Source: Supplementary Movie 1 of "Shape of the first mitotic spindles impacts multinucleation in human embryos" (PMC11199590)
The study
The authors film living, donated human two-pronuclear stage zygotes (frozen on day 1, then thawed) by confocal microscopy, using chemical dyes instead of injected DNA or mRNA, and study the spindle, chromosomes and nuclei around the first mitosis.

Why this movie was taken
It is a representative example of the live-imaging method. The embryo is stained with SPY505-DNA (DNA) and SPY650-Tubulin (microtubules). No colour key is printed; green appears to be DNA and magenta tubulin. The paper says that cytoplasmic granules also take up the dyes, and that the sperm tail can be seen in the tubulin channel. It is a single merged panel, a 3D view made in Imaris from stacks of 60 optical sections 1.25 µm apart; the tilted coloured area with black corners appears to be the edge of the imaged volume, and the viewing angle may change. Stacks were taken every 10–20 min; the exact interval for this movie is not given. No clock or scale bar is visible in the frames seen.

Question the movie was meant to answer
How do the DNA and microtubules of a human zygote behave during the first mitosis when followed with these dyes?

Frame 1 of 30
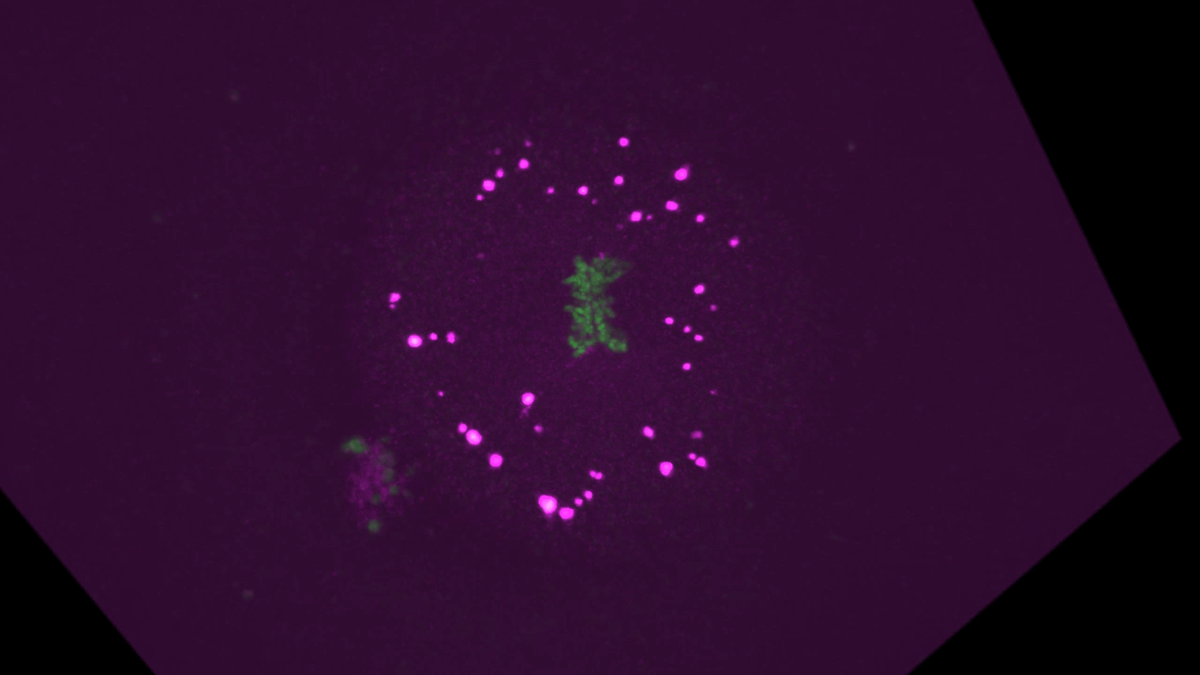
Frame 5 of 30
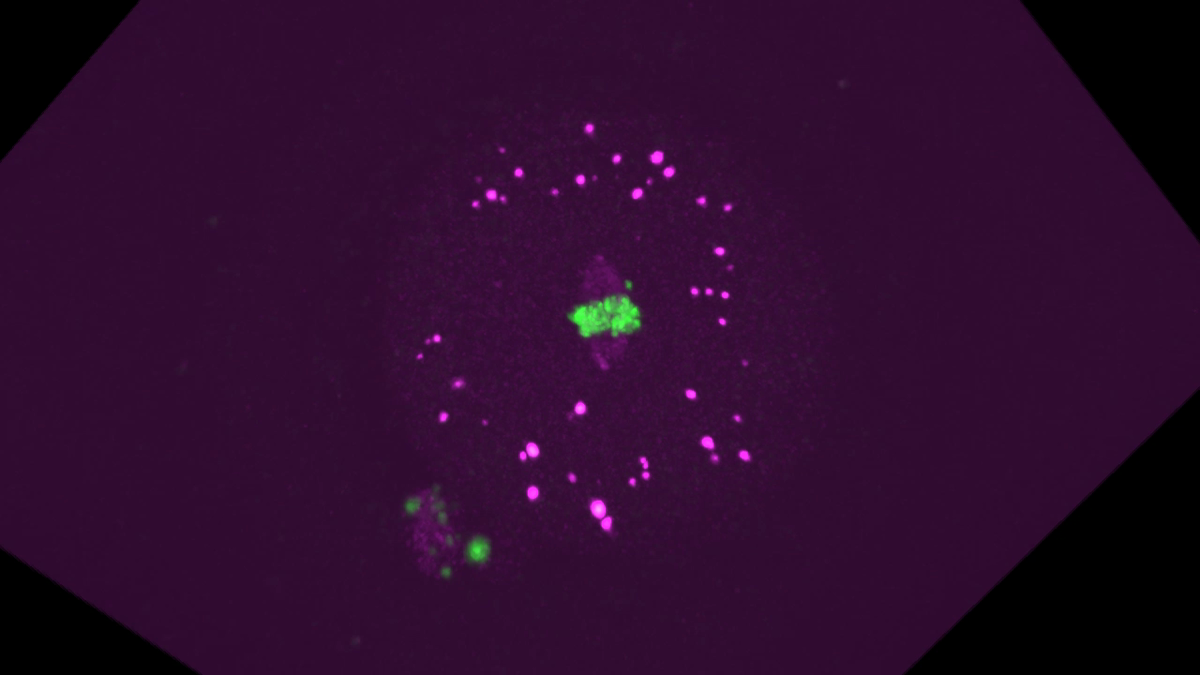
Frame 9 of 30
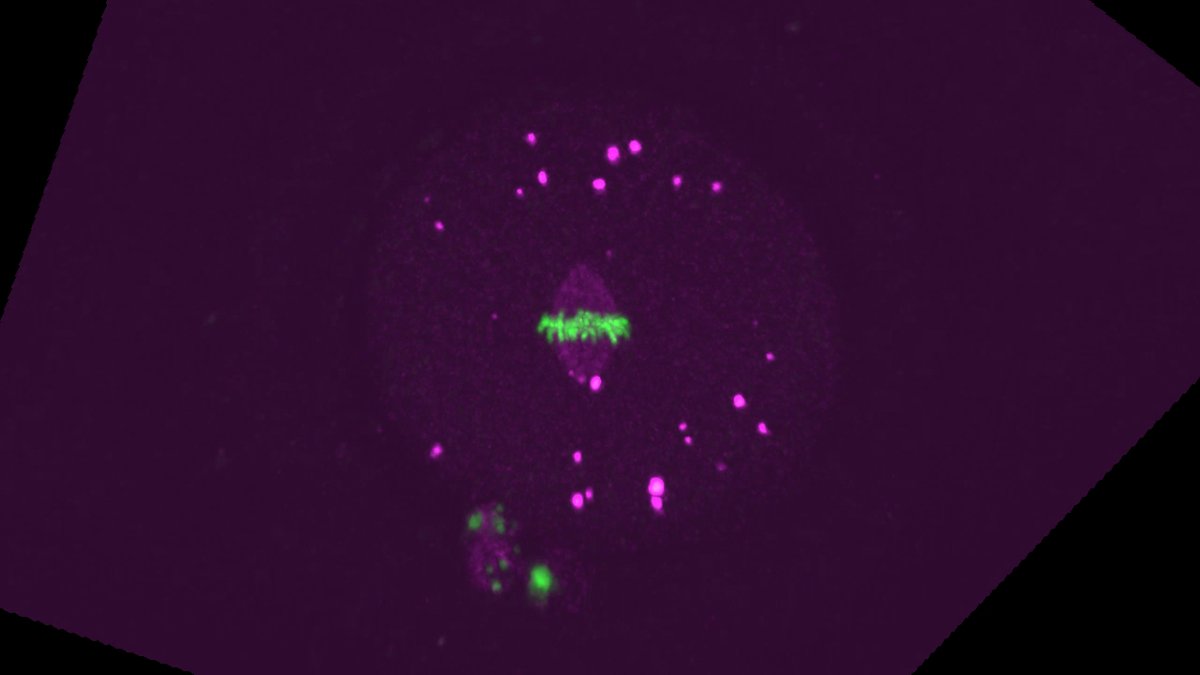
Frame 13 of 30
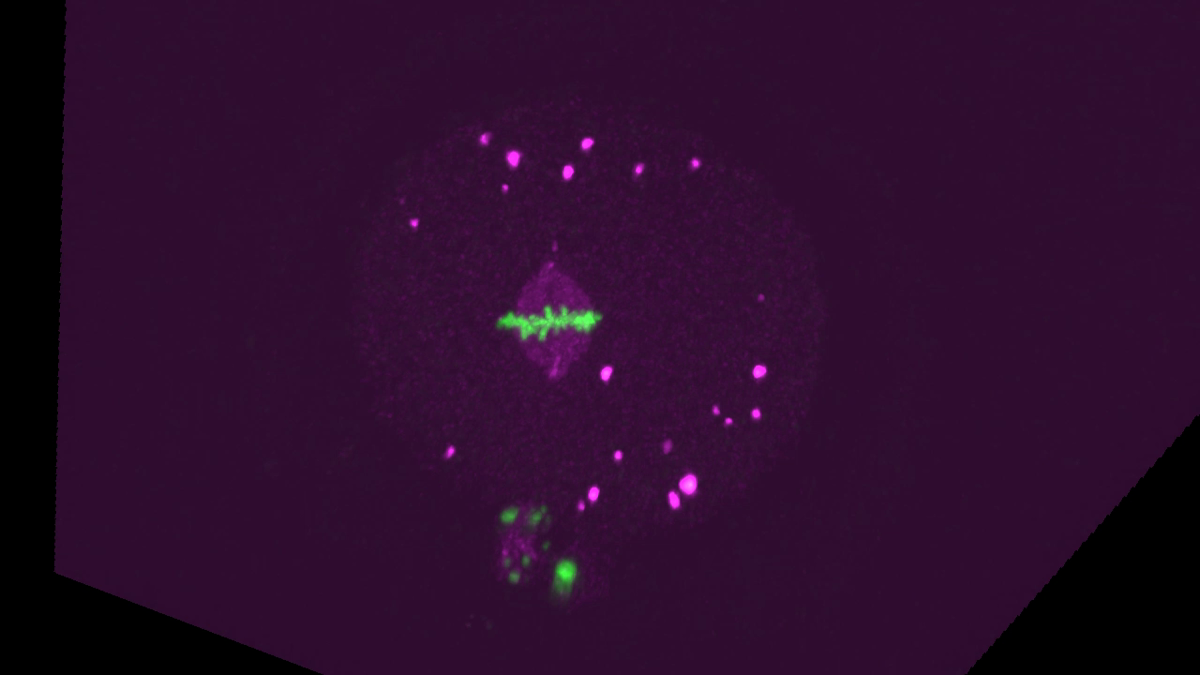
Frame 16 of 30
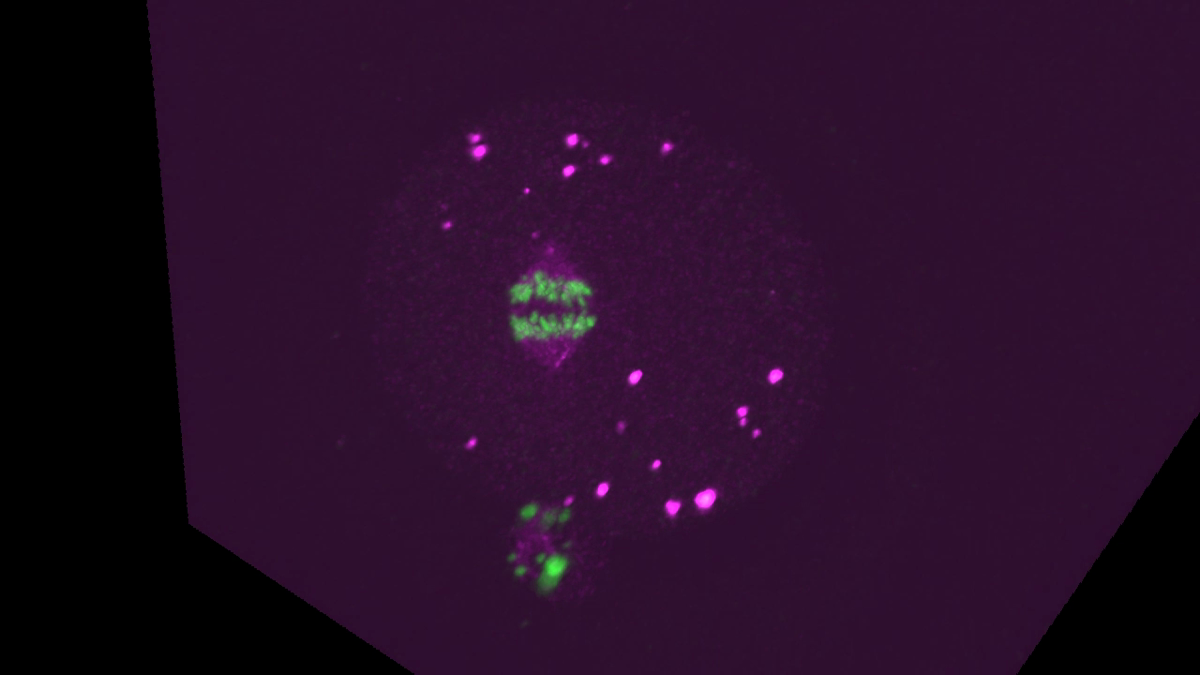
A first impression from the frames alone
One bipolar tubulin spindle appears in the gap between two chromosome clusters, with the clusters outside it. Frames: in frame 4 the first visible tubulin cones share one pair of poles and run through the gap, while the two compact clusters flank this column; by frame 5 they have merged into one plate. Established: mouse and bovine zygotes can form dual spindles around the parental genomes. Inference: in this embryo the genomes (parental identity guessed) may have been drawn laterally onto one central spindle rather than two parallel spindles fusing. A faint second array around each cluster could be below detection.

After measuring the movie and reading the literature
Early human spindle hugs both chromosome groups
In the two fertilised human eggs where it could be measured, while the two chromosome groups are still apart the young spindle shows only two ends, but its tubulin signal is stronger over the inner sides of the two groups than in the gap between them, so the first reader's single central column is not what the movie shows.

The test that would decide the question, slicing the spindle across its axis with pole and parental markers, cannot be run on these projections. What follows rests on two embryos: six were viewed, four could not be measured at this stage, and the paper imaged 31.

Before the pronuclear envelopes break down, the condensed chromosomes lie along the interface of the two pronuclei. Two small tubulin spots, one with the sperm tail, already mark its ends in frames 1-3. In frame 4 the chromosomes form two compact clusters side by side, with tubulin caps at one visible pole above and one below the gap; by frame 5 there is one DNA mass. That part of the observation stands.

The claim that the microtubules run through the gap with the clusters outside does not. The gap reads 62.0±0.8 and the inner cluster halves 66.1±0.9 and 69.4±1.2. Over 108 measuring settings the gap dip is 0.61 (0.39-0.79); in frames 5-13 medians are 0.07-0.25 and no value exceeds 0.38. Supplementary Movie 7 repeats it: 0.51 (0.42-0.59), against medians of 0.07-0.34 once the clusters have joined.

Several measurements limit this. In frame 4 the gap is no darker than the outer cluster halves, so it is not empty. Subtracting worst-case DNA bleed-through lowers the dip to 0.51 (0.30-0.72), which overlaps the controls. One later frame of Movie 7 scattered from -0.04 to 0.81. Bleed-through alone is nevertheless unlikely: in Movie 7, outer cluster halves with nearly as bright DNA have about half the tubulin signal of inner halves, and late DNA masses add at most 5 units.

The seen part is two visible poles and two tubulin arms that merge. The cause is inference: two centrosomes, each arm on one parental genome. The rival is two neighbouring spindles with unresolved poles, as in cattle, where two arrays form around adjacent genomes and look fused by metaphase. These frames cannot separate the two.

The paper prints this time point in Fig. 1a(ii) and draws two poles flanked by two chromosome groups in Fig. 6. Fig. 4 shows gamma-tubulin poles only at later stages, and Fig. 2 shows none of this step. What is left as new is a faint, measured human example of a known kind of transition. One likely relevant paper (Cavazza 2021) could not be read.

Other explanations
1. Two proximate spindles, one per group, with poles side by side and unresolved. For: two-peaked mid-zone in 2 of 2 measurable embryos; the published bovine sequence. Against: a single focus seen at each end, but poles a few micrometres apart or stacked in depth would merge. About 30%. These data cannot split it from the best reading.
2. One central column with the clusters outside it (first reader). For: caps sit above and below the gap, and the gap is at or slightly above background (62.0 against 57). Against: inner cluster halves exceed the gap in both embryos. About 7%.
3. Bleed-through or projection effect. Against: in Movie 7 outer cluster halves with DNA 216-236 read 47 and 55 while inner halves with DNA 244-246 read 95 and 88; its late DNA masses (frames 67-73, DNA about 160-230) add only -2 to +5. For: in the main movie the excess is only 4-7 units and worst-case bleed is about 3. About 8%.

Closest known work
Nearest: PMC8563290 (bovine dual spindles; opened, passages). Two arrays form beside each other around proximate genomes, align and look fused by metaphase; in proximate/fused spindles the two centrosomes usually lie at opposite poles. Same: a two-part array that becomes one. Differs: bovine, 2.5 min sampling. Left as new: only the measured two-peaked tubulin profile in two human zygotes.
PMC11199590 (source; opened): prints the frame and draws the two-pole scheme; does not measure the gap.
PMC9643329 (human first mitosis; opened, passages): live imaging of DNA; suggests dual spindles by analogy and from mis-fertilised zygotes.
PMC6814755 (primate zygotes; opened, passages): duplicated centrioles at the edges of apposed pronuclei; male and female chromosomes condense separately.
PMC9528162 (bovine parental genome segregation; abstract only, not opened).
Cavazza et al. 2021 (Cell) is cited by these papers but was not found in the searches and not read; it may already cover this.

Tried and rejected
Single central column: disfavoured by profiles in 2 of 2 measurable embryos. Bleed-through as the whole cause: disfavoured by late DNA in both movies and by inner/outer halves in Movie 7. Poles first appearing in frame 4: rejected, spots are there in frames 1-3. Profiles of Movies 4-6: unusable. Two separate pole pairs: none seen, not excluded.

